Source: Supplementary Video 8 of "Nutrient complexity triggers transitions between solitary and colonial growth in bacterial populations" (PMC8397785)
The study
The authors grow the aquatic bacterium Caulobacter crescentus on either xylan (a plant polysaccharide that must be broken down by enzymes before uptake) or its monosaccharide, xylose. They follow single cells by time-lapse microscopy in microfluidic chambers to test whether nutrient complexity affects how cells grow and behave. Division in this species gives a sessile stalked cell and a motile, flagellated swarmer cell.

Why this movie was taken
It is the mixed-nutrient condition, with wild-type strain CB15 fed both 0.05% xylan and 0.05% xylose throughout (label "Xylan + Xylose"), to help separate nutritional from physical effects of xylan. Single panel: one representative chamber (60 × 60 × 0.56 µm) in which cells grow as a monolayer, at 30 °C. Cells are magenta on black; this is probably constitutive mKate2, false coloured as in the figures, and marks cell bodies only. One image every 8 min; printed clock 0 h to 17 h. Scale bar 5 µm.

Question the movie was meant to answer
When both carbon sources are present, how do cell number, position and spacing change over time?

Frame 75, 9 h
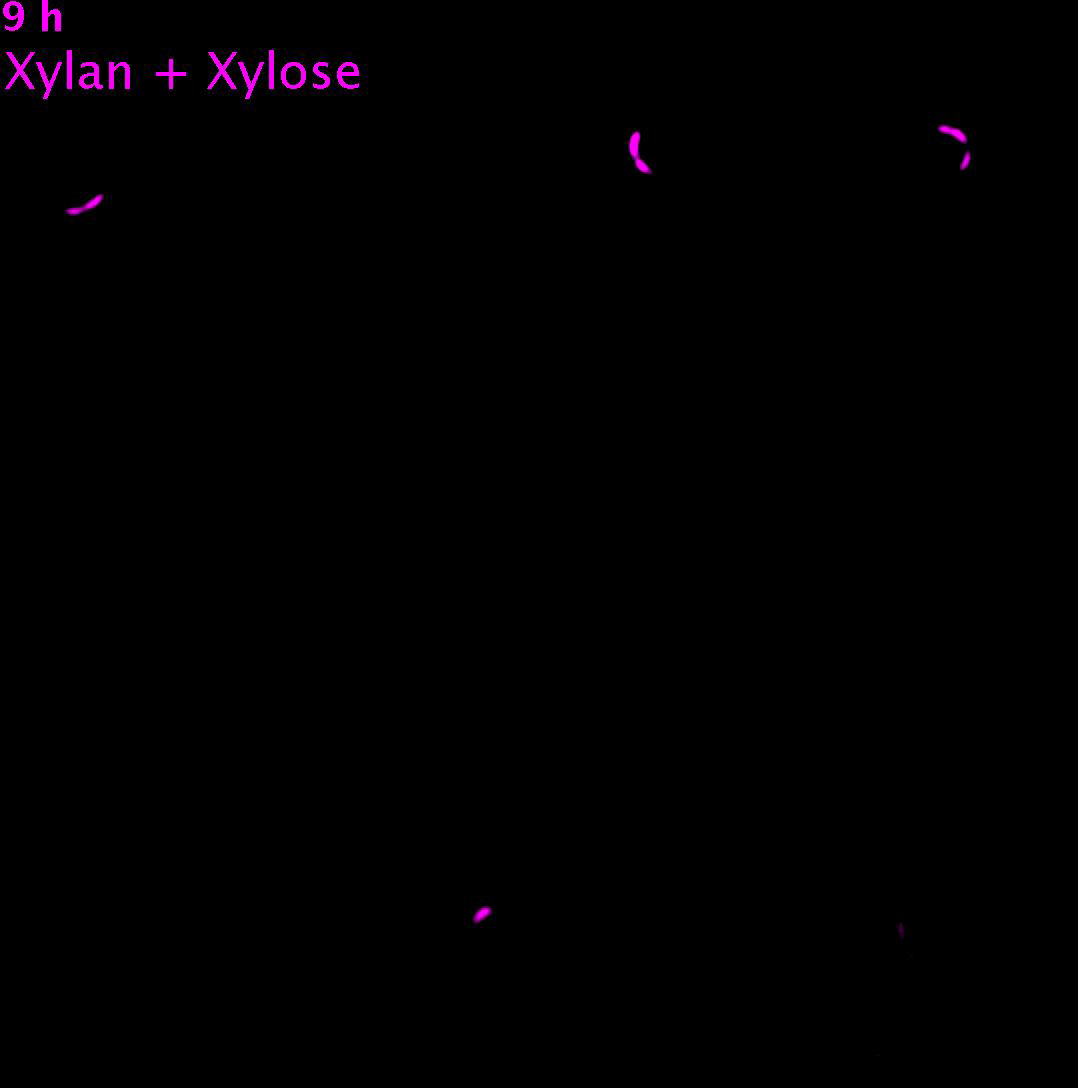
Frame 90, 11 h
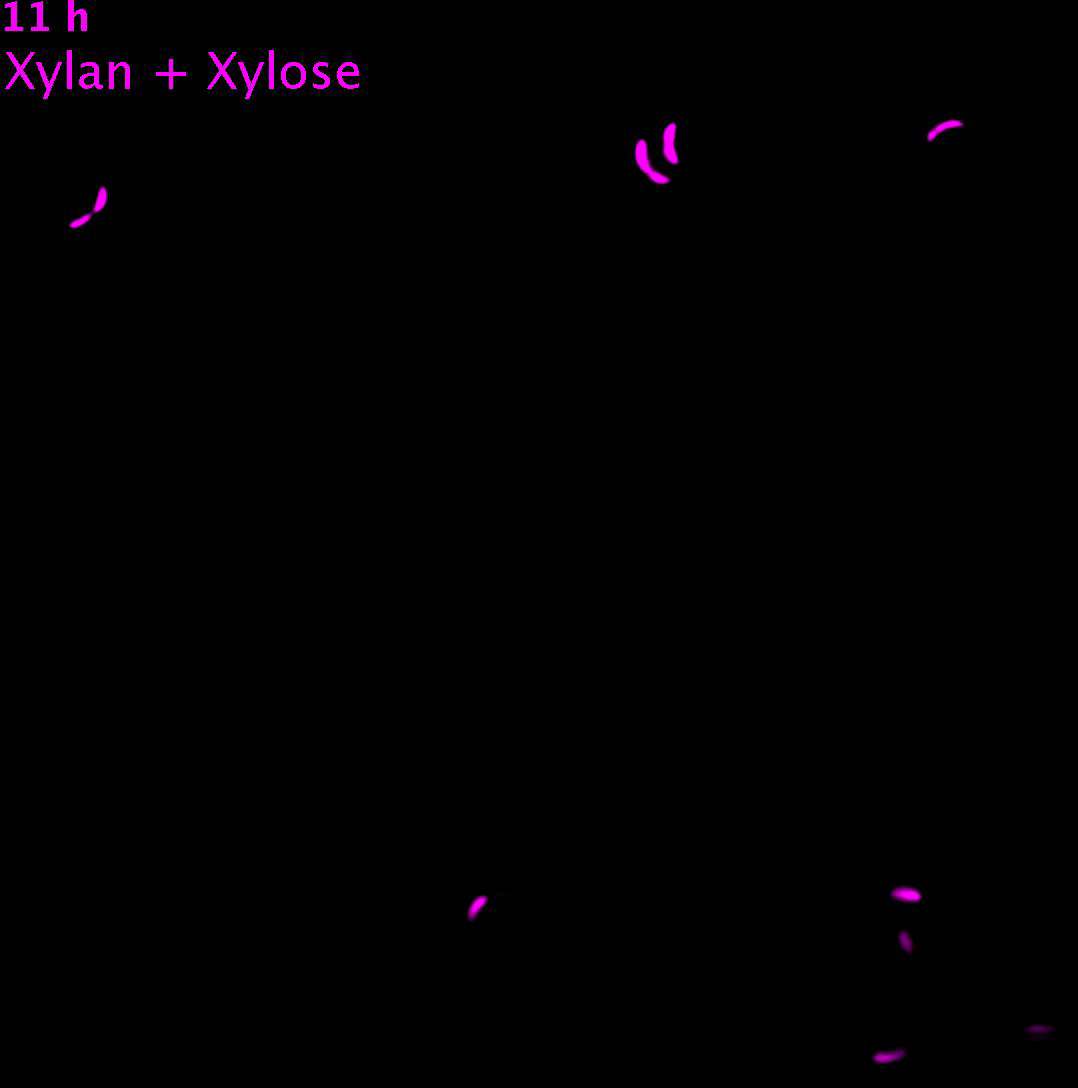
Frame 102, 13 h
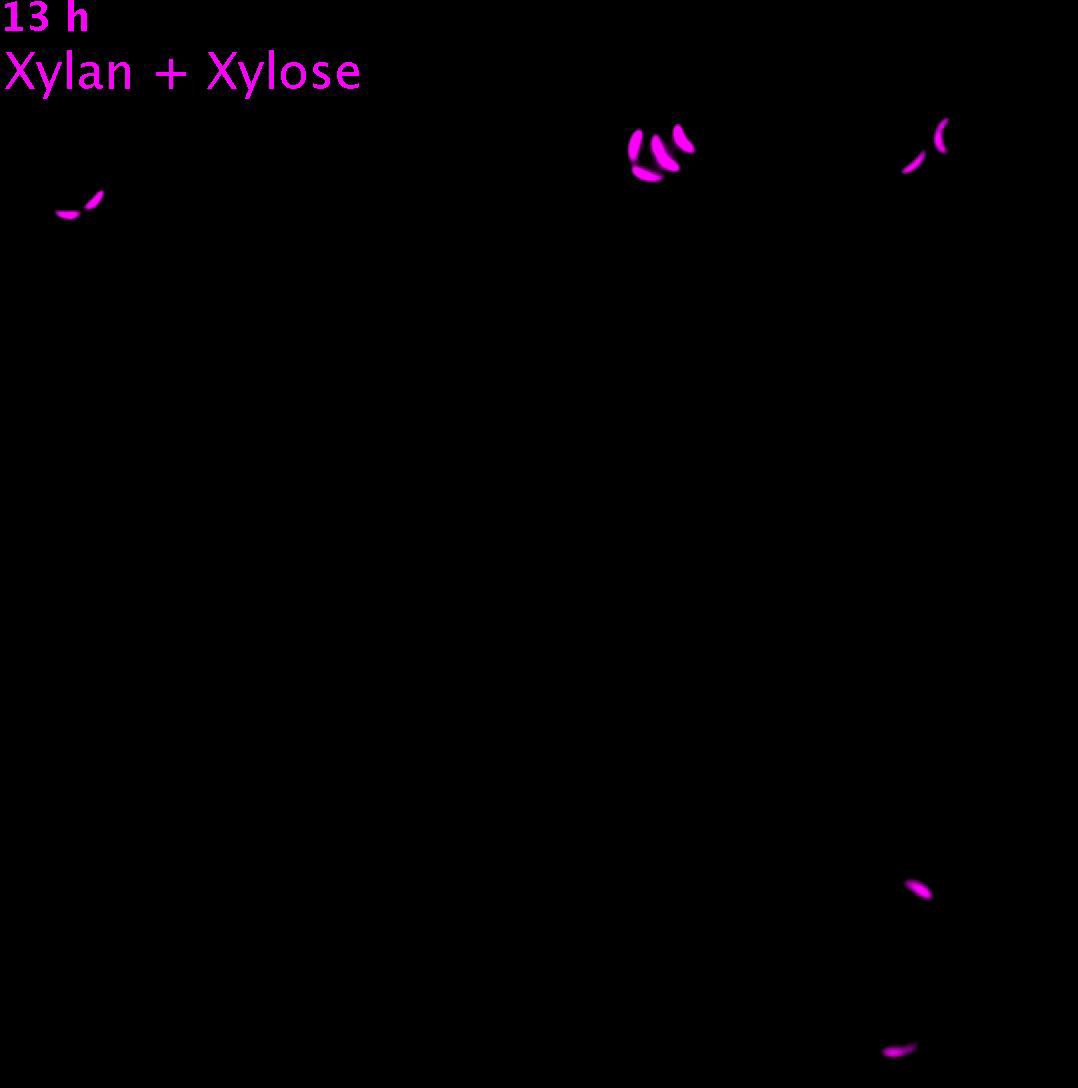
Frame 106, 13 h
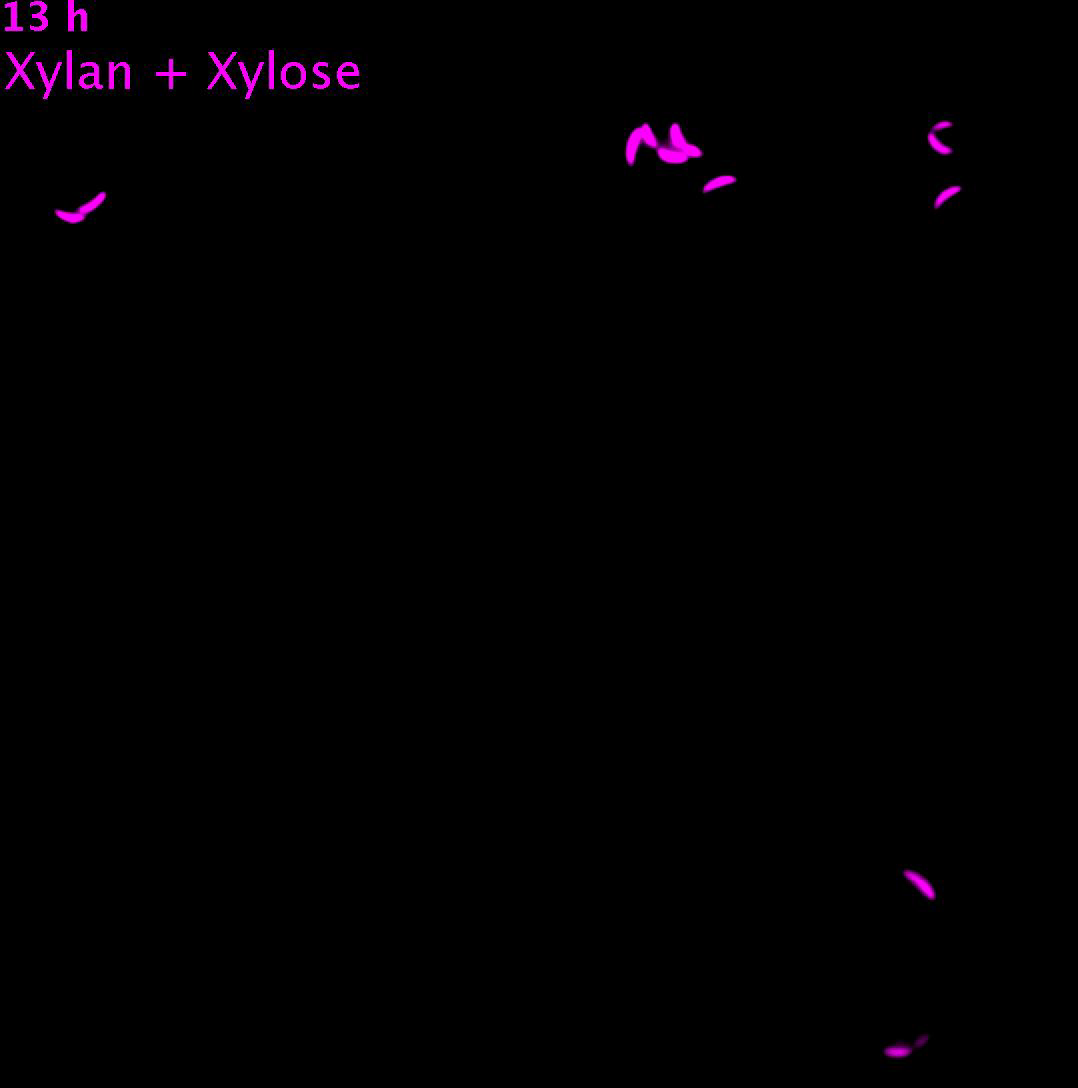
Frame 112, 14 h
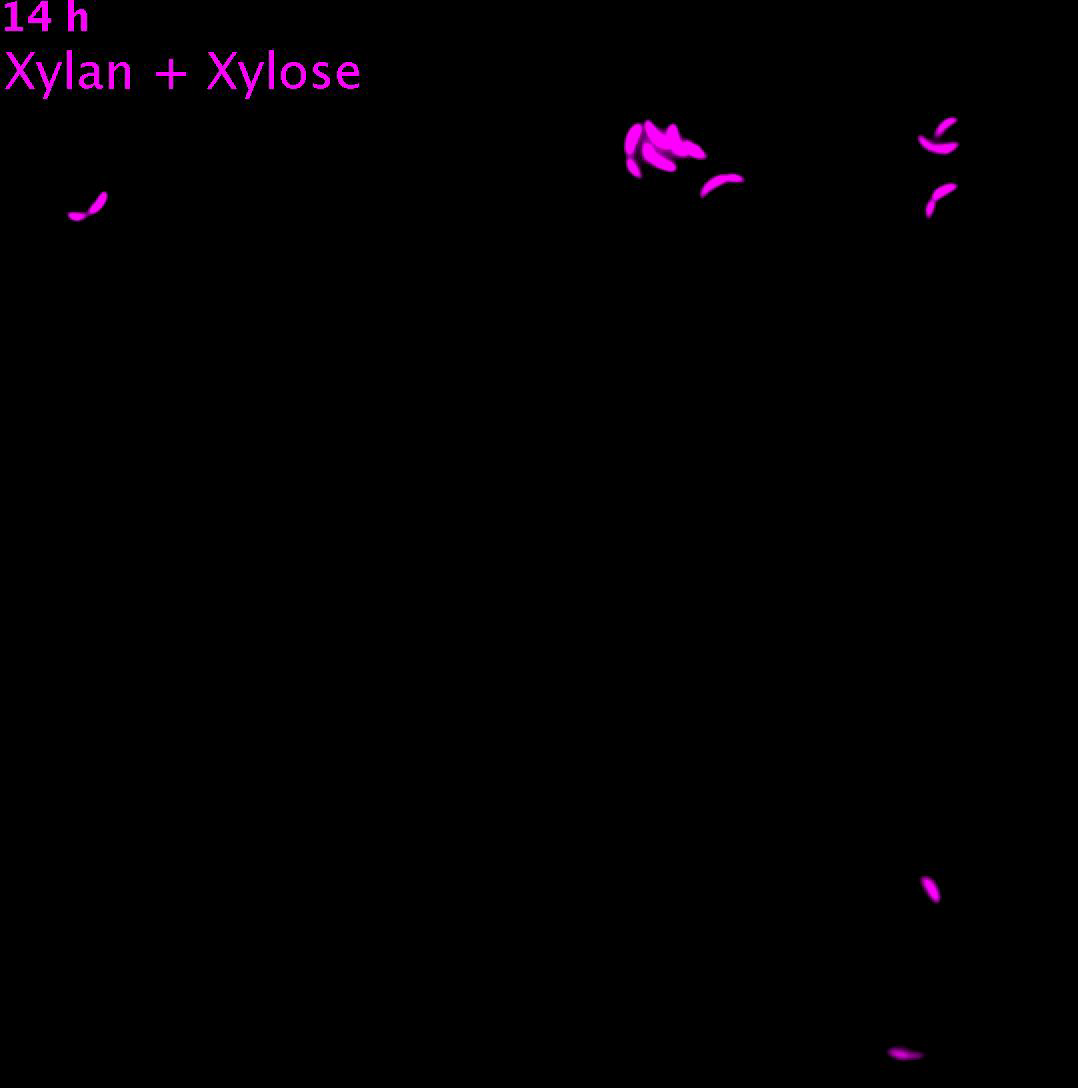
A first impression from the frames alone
The first retained daughter divides almost together with its mother, with little sign of a swarmer delay. Seen: the smaller sister is at the mother's tip at frame 79 and a body lies alongside at frame 83. By frame 91 that body has a waist while the mother's lower part is separating, and by frame 94 the daughter is two bodies. Mother and newborn therefore divide within a few frames of each other. Established: a newborn swarmer normally spends a G1-like period before replicating, so it should divide clearly later than its stalked sister, and surface contact is reported to speed swarmer differentiation in Caulobacter. Inference: early contact with the surface or mother may have shortened the motile phase in the very daughter that stayed. The notes report that it divided, not this near-synchrony. Its identity is uncertain because the swap from tip to side fell between frames.

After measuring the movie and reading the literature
Daughter divides alongside an unusually slow mother
In one pair, a daughter bacterium that stayed beside its mother divided about 16 minutes after her; the mother's cycle was unusually long and the daughter's was not unusually short, so the pair gives no support for a shortened swarmer phase.

First, what is missing. The movie has no marker of replication, stalk or flagellum, so the swarmer phase itself cannot be read. Only two comparison pairs come from the same medium. Supplementary Fig. 10, which shows this experiment, was read only in part as text.

A newborn Caulobacter daughter stays beside its mother and divides almost with her. That is real in this one pair. They split at frame 75; the mother splits again at 91 and the daughter at 93, giving cycles of 16 and 18 frames, about 125 and 140 min. Between frames 79 and 80 the cells shift, but their areas carry over, so an exchange of cells is unlikely. A brightness jump at frames 77-78 affects sizes more than division times.

The suggested cause, a shortened swarmer phase, is not supported. The mother's cycles are 19, 10, 8, 12, 16 and 10 frames; hers here is longer than 4 of her 5 others, and longer than the earlier sister's in 6 of 7 comparison pairs. The daughter's 18 frames is inside the range of the later sisters: 3 of 7 were shorter and 4 longer. In all 7 of those pairs, two in the upper-right colony, four in xylan and one in xylose, the sisters stay close and yet the second lags by 5 frames or more. The focal gap is therefore small mainly because the mother was late.

Several measurements go against this. The two later sisters in the same chamber took about 20 frames or more, so 18 is slightly short for that medium. Two later pairs in the focal colony are also close, about 12 and 13 and about 9 and 10 frames; one slow mother does not explain those. In one, the daughter stayed joined for several frames and was released as long as its mother, so birth is scored late; in the other the stalked sister is unknown. Comparison pairs were mostly ordered by who divided first, which favours a delay. And a short birth does not reliably explain the mother's slow cycle, since an even shorter one at frame 65 led to a 12-frame cycle.

In what I read, the source paper describes swarmers that do not disperse on xylan and draws lineage trees, but gives no sister timing. The nearest paper opened, PMC11474046, compares siblings on agarose and finds swarmer progeny about 13% slower growing on average. Verdict: a correct observation of one pair, most likely ordinary sister variation; cause untested.

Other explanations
1. Contact with surface or mother shortened the swarmer phase (about 10%). For: 3 of 3 near-synchronous pairs in this colony; 18 frames is slightly below the two same-chamber comparisons. Against: 7 of 7 retained pairs elsewhere lag by 5 frames or more despite staying close; the daughter's cycle is within range. Untested: no replication, flagellum or stalk marker.
2. The body is an older arriving cell (about 5%). For: jump between frames 79 and 80. Against: areas carry over.
3. Late release of a large daughter blurs 'birth' (about 15%). For the frame 103-105 pair a neck is visible from about frame 100 and the freed daughter is as long as the mother (35 px each). For the focal pair, the neck is visible only 1-2 frames before the split.
4. Focus or brightness artefact (under 5%). The jump at 77-78 is real but the bodies and necks at 91-95 are clearly resolved.

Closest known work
PMC11474046 (opened, passages only) is the nearest: C. crescentus siblings tracked on agarose; swarmer progeny grow on average about 13% slower than stalked siblings, and cells are sorted by interdivision time. Same: sisters kept in place are compared. Differs: agarose, many cells, a G1 marker, no xylan/xylose chambers. Left as new: only unconfirmed near-synchrony in one small lineage.
Not opened, abstracts only: PMC6581867 and PMC9568603 (pili, surface attachment, cell separation), PMC2714070 and PMC2217572 (cell-cycle models). Surface contact speeding swarmer differentiation is recalled from memory; no paper directly reporting it was found.

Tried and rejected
Needed tests that could not be run (no calls left): blind scoring of more mixed-medium pairs with old pole assigned beforehand; a replication or stalk marker; scoring NA1000. First crops missed the cells and were redone (checks replaced by 5-7). Size control was checked at three thresholds and remains weak. General synchrony of retained sisters was rejected by 7 of 7 pairs outside this colony. Times outside the main movie were read by eye, about 1 frame; the first xylan daughter's identity is less sure after frames 51-52.

